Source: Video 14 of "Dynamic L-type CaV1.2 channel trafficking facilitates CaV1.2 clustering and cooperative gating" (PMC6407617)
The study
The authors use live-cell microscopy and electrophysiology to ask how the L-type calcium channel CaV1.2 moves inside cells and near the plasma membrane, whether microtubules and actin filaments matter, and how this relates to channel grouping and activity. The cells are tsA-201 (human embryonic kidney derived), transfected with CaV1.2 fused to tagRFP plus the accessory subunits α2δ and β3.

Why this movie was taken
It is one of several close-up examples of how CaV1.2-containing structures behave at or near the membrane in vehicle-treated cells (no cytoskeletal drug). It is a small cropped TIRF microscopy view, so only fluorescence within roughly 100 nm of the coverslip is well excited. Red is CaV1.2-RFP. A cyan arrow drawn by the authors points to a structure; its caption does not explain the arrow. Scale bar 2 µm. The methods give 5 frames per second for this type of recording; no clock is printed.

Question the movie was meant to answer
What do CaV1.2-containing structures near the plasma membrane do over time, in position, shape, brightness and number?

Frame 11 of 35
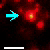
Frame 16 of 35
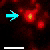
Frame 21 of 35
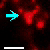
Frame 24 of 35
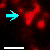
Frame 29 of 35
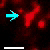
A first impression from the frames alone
The core is lost just before the arm gains signal. Seen: the core is compact at frame 18, elongated and displaced away from the arm at frames 19-20, and almost gone by frames 21-22. Over frames 21-24 the arm's beads thicken into a rod and the link becomes solid. The core was last seen on the side away from the arm, so a simple slide of the core into the arm is not what the frames show. Inference: channel may disperse through a connected lumen or membrane and then fill the arm, or the whole compartment may tilt so that the core rises as the arm descends. The short delay makes a mechanical or membrane link plausible, but this is one event.

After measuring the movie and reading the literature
Bright centre stretches away, then side arm brightens
In one event in one close-up movie, the bright centre of a calcium-channel compartment fades as the compartment stretches out a stalk that later breaks off, and a side arm on the other side brightens about half a second later, with no evidence that the centre emptied into the arm.

First, what cannot be settled. Whether core channels reach the arm, and whether depth or amount changed, need photoconversion and two-depth TIRF or unclipped raw data; none exists here. The search for repeats in five other TIRF movies failed its positive control, so this remains 1 of 1 event.

What is seen is real. In this TIRF close-up of a CaV1.2 ovoid, the bright core shrinks over frames 18-20 and is gone at 21, and the arm thickens from 22. By half-times the core falls at 18.3-20.0, depending on how it is defined, and the arm rises at 21.7-22.5, a delay of about 0.3-0.8 s at the stated 5 Hz. 'Lost' overstates it: the core is a display-coded zone above the point where red clips, so moderate dimming makes it vanish.

Where the core goes is the firmer part. It drifts away from the arm from about frame 8. As it fades, the body narrows and its lower end pushes out: stem-front signal runs 83, 97, 115, 150 over frames 18-21, before the arm rises. That stem is separate by frames 33-35. I read this as an ovoid stretching towards fission, the event for which the authors show the movie.

The arm is less clear. When its gain begins, the join with the body is at its weakest: the bottleneck is 221 at frame 18, 187 at 22 and 214 at 23. This speaks against simple filling through the join, but the body and arm never separate, and the inner bead is clipped and not later than the tip (21.8 against 22.7). So my earlier distal-first argument holds only for the join, whose fall partly reflects the narrowing body. Clipped pixels in the inner bead drop as those farther out increase at frame 22, so part of the change is the bead moving outward. New signal above the tip suggests arriving membrane; the fading spot above it is within noise. Tilt also fits: the cluster total dips at 22 and partly recovers by 25.

Against my reading, therefore: the uninterrupted contact, the inner bead's timing, the dip in total, and small uncorrected excesses in Videos 11 and 12. For it: the opposite direction of the core and the earlier stem gain.

The source reports fission, ovoids and tubules, but not this order in what I read and viewed; its supplementary images could not be opened. Tubules leaving an endosome and breaking at the root are known (PMC3091875). What is left as new is one uncoupled or coupled arm change beside an ordinary fission, with cause untested.

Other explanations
1) Core channels pass through a connected lumen or membrane into the arm: about 15%. For: order in time; the body and arm always touch, bottleneck never below 187; inner bead not later than tip. Against: core leaves in the other direction, stem gains first, join weakest when the arm gain starts. 2) Whole compartment tilts, core rising and arm descending: about 20%. For: cluster total 48,880 (18), 43,986 (22), 46,836 (25), as depth change could give; arm stations rise within about one frame of each other. Against: lateral stretch and scission explain the core without depth. No axial data. 3) Inner bead slides or lengthens outward, unrelated to the core: about 10% alone; clipped-fraction swap supports it, but the arm box total also rises by about 3,400 between frames 21 and 26. 4) Display effect only: about 5%; clipping exaggerates 'loss', and yellow specks in Fig. 1E look alike, but stem and arm tip changes lie below the clip. Field focus jump or bleaching: unlikely at 18-24, neighbour lacks the step.

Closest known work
PMC6407617 (source, opened in passages): same event class; fission, ovoids and tubules reported; the internal order is what is left. PMC3091875 (nearest other paper opened, in passages): transferrin tubules radiate from the endosome's vacuolar part and undergo fission at the root in live HeLa cells; same kind of shape change, different cargo, no core-arm timing. PMC5179261 (opened in passages): formation and fission of endosomal tubules in recycling; class only. PMC8197997 (opened in passages): review of CaV1.2 trafficking citing the source; no matching event found. PMC8353527, PMC9108610, PMC4595625 (search openings only): tubule scission and axial TIRF.

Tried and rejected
Mass balance of core against arm: unusable, display clipped. Fixed arm box as filling measure: body overlaps it early. First event scan: missed the main event and was biased by selecting peaks. Second scan: also fails its positive control. Distal-first filling: demoted after bead-by-bead and bottleneck tests. Incoming top spot: within noise.

